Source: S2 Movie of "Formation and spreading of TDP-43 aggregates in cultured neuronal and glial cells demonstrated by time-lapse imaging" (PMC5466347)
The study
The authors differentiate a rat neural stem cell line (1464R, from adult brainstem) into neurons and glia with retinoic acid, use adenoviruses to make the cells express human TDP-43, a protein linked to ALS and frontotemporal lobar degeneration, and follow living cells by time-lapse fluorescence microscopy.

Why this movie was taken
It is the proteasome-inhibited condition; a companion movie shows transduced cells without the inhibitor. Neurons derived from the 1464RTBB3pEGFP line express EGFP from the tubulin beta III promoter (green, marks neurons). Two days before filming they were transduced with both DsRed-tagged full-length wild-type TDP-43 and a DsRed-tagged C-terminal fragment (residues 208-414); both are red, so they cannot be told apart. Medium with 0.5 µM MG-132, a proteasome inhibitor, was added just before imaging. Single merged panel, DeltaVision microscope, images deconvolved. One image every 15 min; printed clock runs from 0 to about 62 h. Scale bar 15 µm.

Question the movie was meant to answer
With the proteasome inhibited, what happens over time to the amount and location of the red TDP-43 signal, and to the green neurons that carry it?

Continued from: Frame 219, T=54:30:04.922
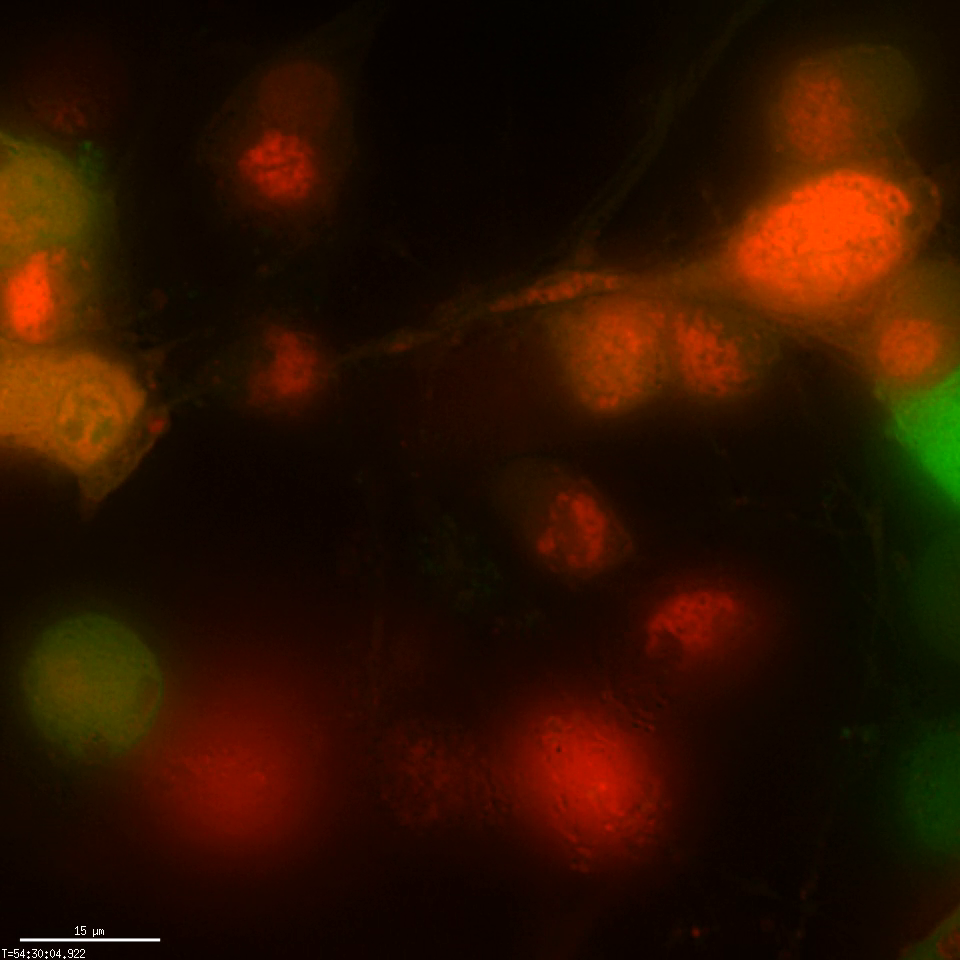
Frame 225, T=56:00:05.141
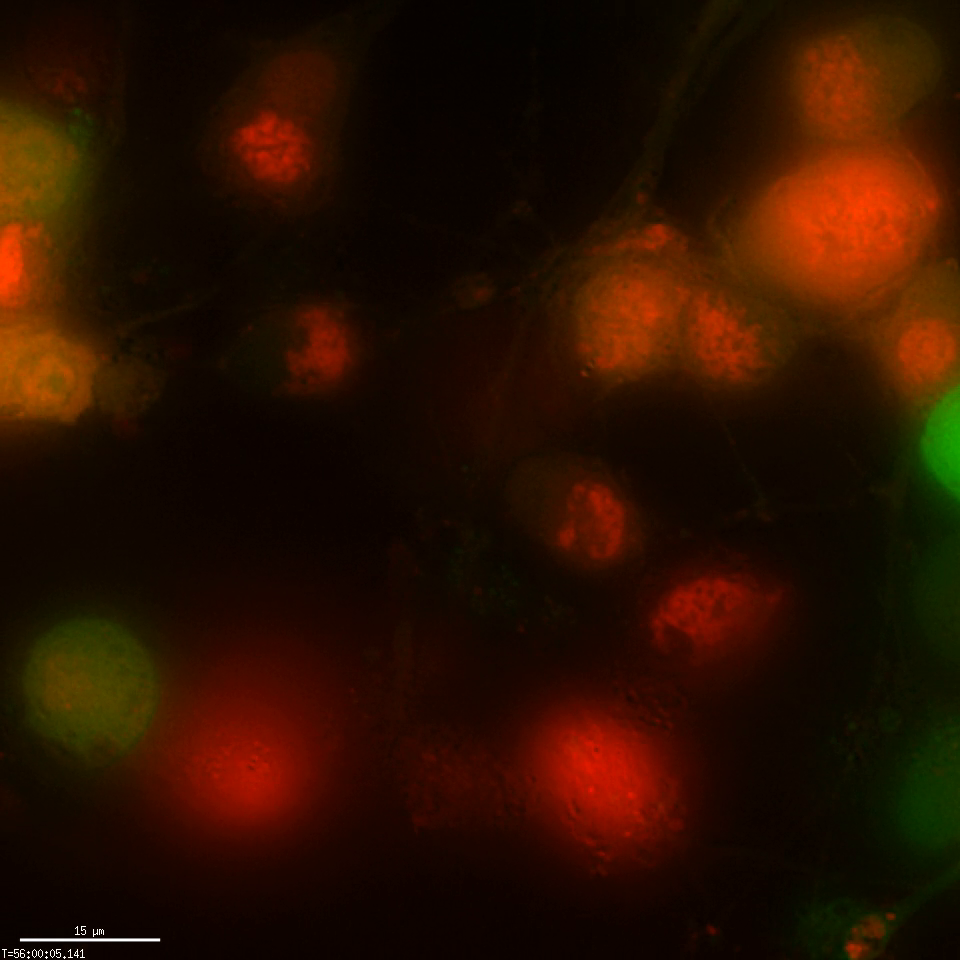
The granule-bearing process of the upper-right neuron lets go of the left-centre cell and retracts. At 54:45 its far part is no longer continuous. By 55:00 a small bulb marks its apparent end, then creeps back toward the soma, while the TDP-43 granules bunch above the paired neurons. The upper-right soma loses its taper and rounds up. At the other end, the left-centre neuron's pointed veil collapses within 15 minutes into a pale, rounded bleb, and its soma shifts about 5 µm away. Near-simultaneous recoil supports tension released by lost adhesion or a broken neurite, so last note's persisting contact probably failed soon afterward. The bulb could be a retraction bulb or a severed fragment.

Both neurons keep EGFP, so this is neurite failure without death so far. MG-132 and TDP-43 load may each weaken the cytoskeleton or adhesion, but the movie cannot separate them.

A small granule-bearing, EGFP-positive body shows briefly at lower right. It is about half the size of the neuron that vanished there and holds separate specks rather than a dense cluster, so it could be a swollen process or another cell, and that neuron's fate stays open. TDP-43 clusters in other survivors persist.

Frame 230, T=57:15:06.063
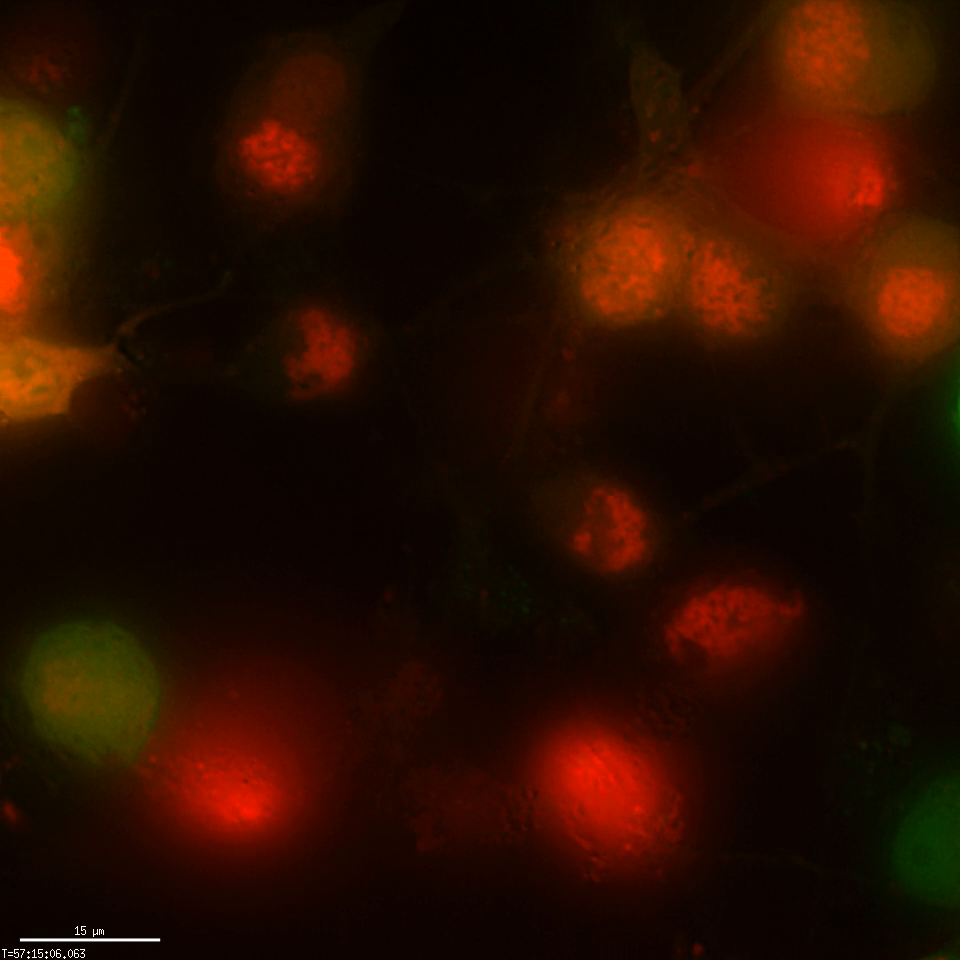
The heavily loaded upper-right neuron now dies, the third such cell to do so, about two hours after its process retracted. Its coarse TDP-43 network blurs into a smooth glow by 56:30, then a compact deposit comes into view at one edge of the soma. Between 57:00 and 57:15 the soma abruptly loses its EGFP and diffuse DsRed dims, while the deposit stays. Soluble protein probably escaped through a ruptured membrane, as before. Neurite failure therefore preceded death here, though it could be an early sign rather than the cause.

The paired neurons and the cells above and to the right keep EGFP and their clusters, so the death has not spread. They shift several micrometres together, much more than most other cells, perhaps pulled by the same network.

The left-centre neuron's pale bleb loses its EGFP by 56:15, leaving a dim DsRed body, so it probably sealed off from the soma and leaked. The soma keeps EGFP and draws out again toward a fine neurite, so it can still reshape after recoil.

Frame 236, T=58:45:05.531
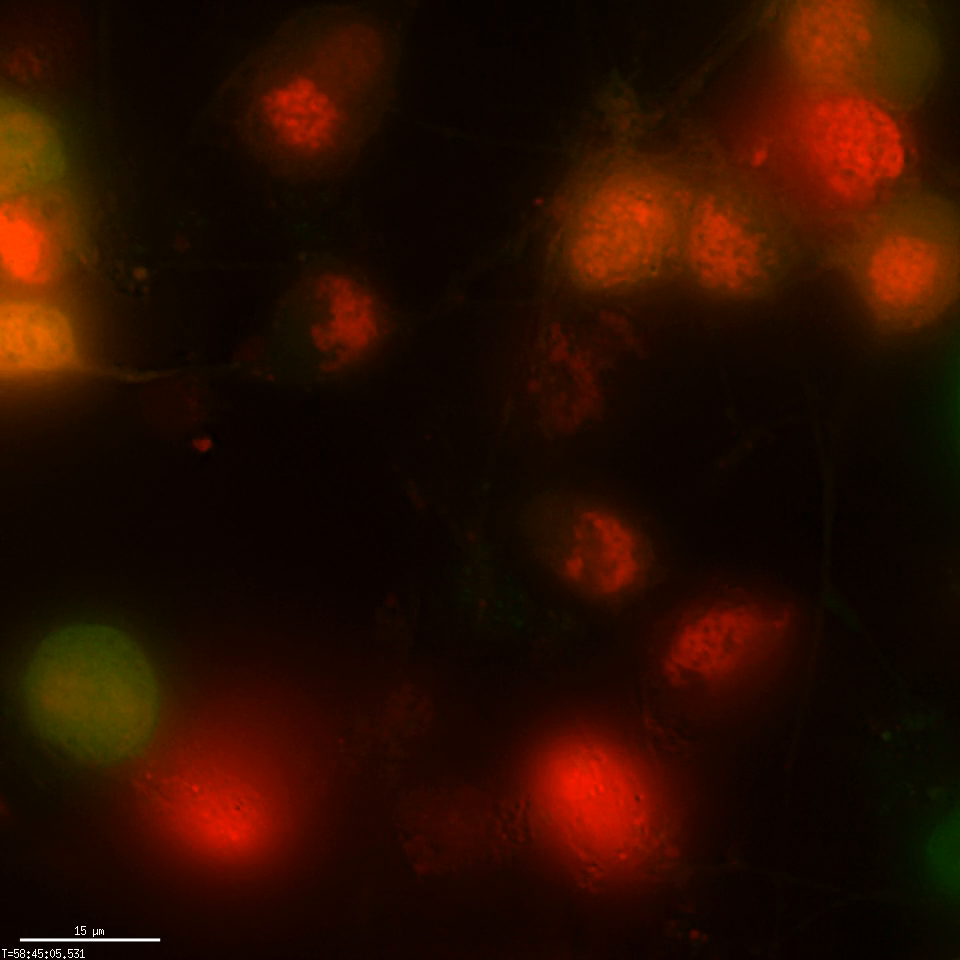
No further neuron visibly dies here; tension keeps remodelling the survivors. The cells across the upper part of the field move about 4 to 5 µm one way, while the small cluster-bearing cell below them and the neighbouring dead remains move about 2 to 3 µm the other way and the rounded companion stays put. Stage drift cannot produce this, and dead remains cannot crawl, so the shared cell network or substrate is probably parting.

The left-centre neuron loses its link to the fine neurite by about 58:00, and its soma pulls back and becomes blockier. A thin process then runs from its lower corner to the neighbouring TDP-43-loaded cell. It may be a stretched tether rather than new outgrowth. The dim DsRed bleb is left along this strand, away from the soma, supporting separation.

In the dead upper-right neuron, a coarse, rounded TDP-43 mass gradually sharpens without EGFP returning. Its apparent enlargement is probably refocusing or turning, so the earlier small edge deposit understated what the corpse retained. A dim granular DsRed body below the paired neurons also comes into focus, probably the central neuron's remains. Survivors keep their clusters.

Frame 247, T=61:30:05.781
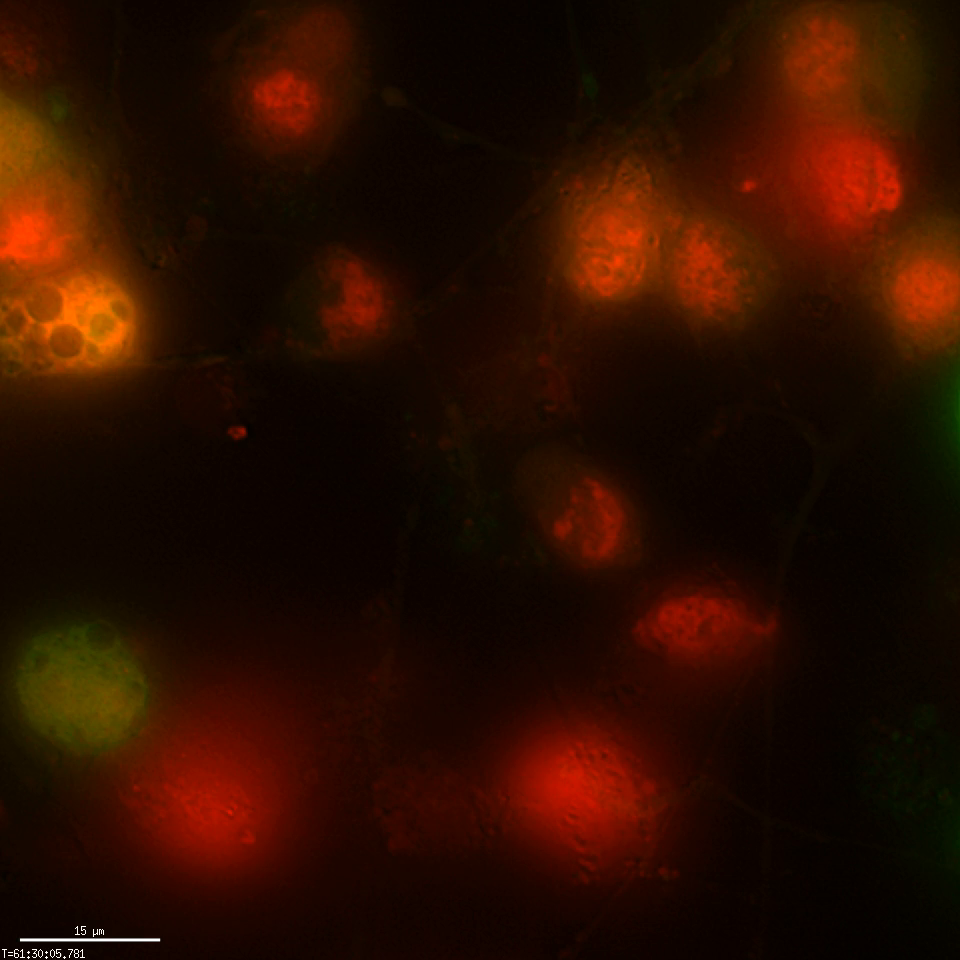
Vacuolation now overtakes the left-centre neuron, which had reshaped for hours with mostly diffuse TDP-43. Small cavities are visible at 59:45, and by 60:00 they are larger; by 61:00–61:30 several round vacuoles, up to about 4 µm wide, crowd the visible soma. They largely exclude EGFP and DsRed-TDP-43, which stay in the cytoplasm between them, so the outer membrane is probably still intact. Swollen ER from unfolded-protein overload under MG-132 is a likely source, but enlarged endosomes or lysosomes could look alike. The upper-left neuron passed through a similar state before it was lost, although this cell's fate is open. Its tether to the loaded neighbour remains traceable as the soma moves back and forth.

The rounded companion gains edge vacuoles by 61:30, and small ones border the left paired neuron. Both keep EGFP, so a dense TDP-43 cluster is not required for vacuolation. Clusters persist in survivors and DsRed in the dead remains; blurring of the latter looks like defocus, leaving no clear sign of clearance after 61 hours.

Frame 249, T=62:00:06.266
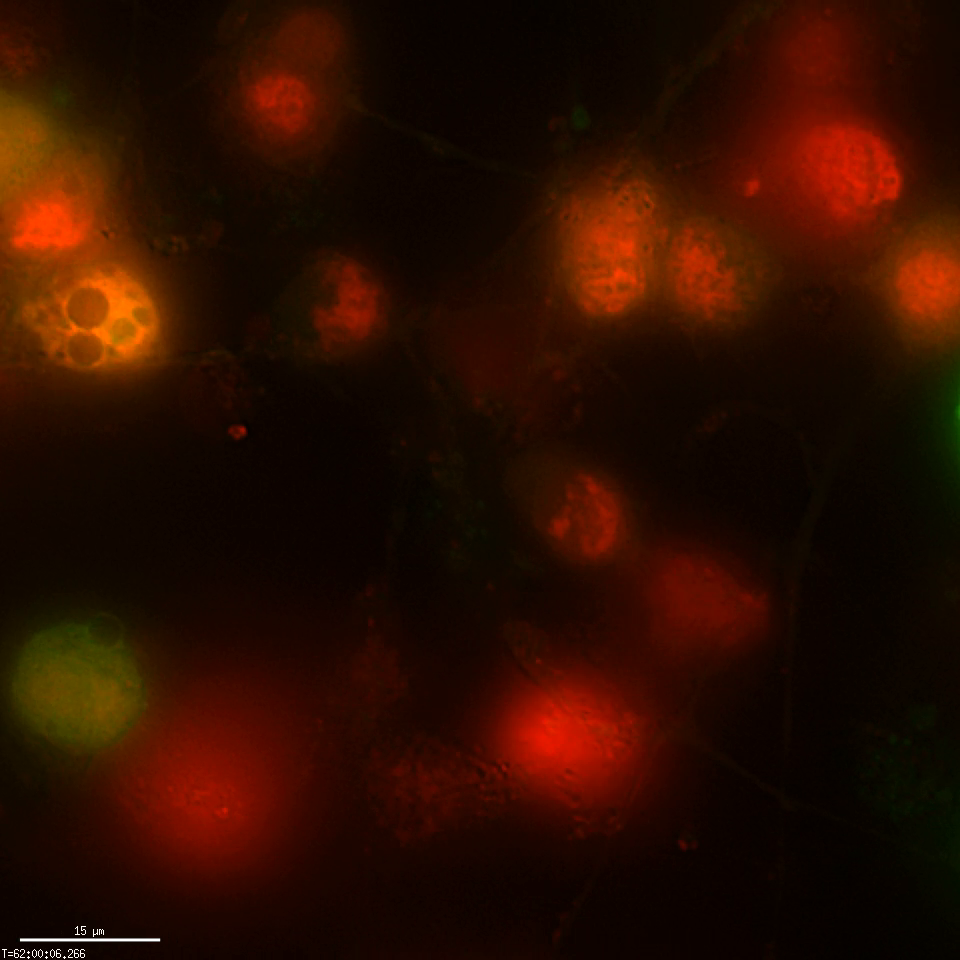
Another TDP-43-loaded neuron now probably dies: the cell above the dead upper-right neuron. Its EGFP and granular TDP-43 texture are present at 61:30 but gone by 61:45, leaving a dim, blurred DsRed glow. Such abrupt loss fits leakage of soluble EGFP through a ruptured membrane, as in the earlier deaths, although lifting out of focus could contribute.

The left-centre neuron moves about 3 µm back into view with its large vacuoles intact and EGFP retained, so vacuolation has not yet ruptured it. The rounded companion's edge vacuole now bulges beyond the soma as a thin ring, perhaps the start of a bleb.

The remains of the first granule-bearing neuron shift about 5 µm and its neighbour's remains blur, probably by loosening and defocus. At 62 hours, TDP-43 clusters persist in survivors and corpses alike. In the companion movie without inhibitor, DsRed-TDP-43 stays mainly in neuronal nuclei for 58 hours, with some cytoplasmic specks and at least one death. Proteasome block is therefore the likely cause of the cytoplasmic build-up, but not of every death.

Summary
Neurons make DsRed-TDP-43 from adenovirus and normally clear TDP-43 through proteasomes and autophagy; MG-132 blocks the first route. At 0 h, TDP-43 is faint and diffuse. A focus appears beside one nucleus within about 1 h and is a granular cluster by 7.75 h; similar clusters form in several neurons by 15.5 h. By 23–36 h they are dense meshworks or masses filling much of the cytoplasm in the most loaded cells. Those cells keep diffuse nuclear TDP-43 while the nucleus can be resolved, but others, such as the central neuron, hold granules in the cytoplasm around a nearly DsRed-free nucleus.

Death is staggered. One neuron with only a speck of TDP-43 blebs and loses EGFP at about 12.5 h, and a vacuolated one is lost by 35.75 h. Four more cells lose EGFP between about 37.5 and 42 h, including the first granule-bearing neuron. Heavily loaded neurons follow at about 52 and 57 h, and another probably at 61.75 h. Abrupt EGFP loss with retained DsRed suggests membrane rupture. From about 54.5 h a neurite contact fails, and by 61.5 h large vacuoles crowd the left-centre neuron. Some loaded neurons survive to 62 h.

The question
With MG-132 present, TDP-43 rises strongly and collects mainly in cytoplasmic, juxtanuclear clusters, with granules in at least one neurite. Nuclear signal persists or was low throughout, so the movie shows cytoplasmic build-up without clear nuclear emptying. Many EGFP neurons vacuolate or die, but visible load predicts fate only loosely.

The movie answers partly. The 0, 35.75 and 48 h frames show amount and location; 54.5 and 62 h show loaded survivors beside remains without EGFP. The companion movie without inhibitor helps: there DsRed-TDP-43 also rises over 58 h but stays mainly nuclear, with scattered cytoplasmic specks, and one strongly loaded neuron still condenses and dies at about 27–29 h. The cytoplasmic location is thus probably due to the inhibitor, as in neuroblastoma cells, where blocking proteasomes but not autophagy gave cytoplasmic TDP-43 aggregates [PMC3953816]. Brightness cannot be compared directly between the two movies, and death cannot be assigned to MG-132 alone. This movie cannot separate full-length protein from fragment, or aggregates from lysosomes; in another movie of the study, tagging them separately, one early inhibited neuron holds the fragment in the cytoplasm while full-length protein is still mainly nuclear. Saturation and focus changes limit quantification.

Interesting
1. TDP-43 deposits outlast their neurons: the first granule-bearing neuron's remains keep DsRed for about 24 h after EGFP loss. The persistence is clear; insolubility is a guess, since DsRed is stable and tetrameric. Test with detergent extraction, phospho-TDP-43 and LAMP1 staining, and a monomeric tag.

2. Large vacuoles form in neurons without dense TDP-43 clusters, in the upper-left neuron from about 19.5 h and the left-centre neuron by 60 h. This may be ER swelling from proteasome block, separate from inclusion toxicity. The vacuoles are certain, their origin is not. Test with ER and endolysosomal markers, and MG-132 on untransduced neurons.

3. The upper-right neuron's granule-bearing process detaches and retracts about two hours before its soma dies, while the cell it touched recoils. Neurite or adhesion failure might be an early step in death, or just network tension. Confidence in the order is fairly high for this one cell, low for cause. Test with tubulin and calcium imaging, laser cutting of neurites and a membrane-permeability dye across many cells.

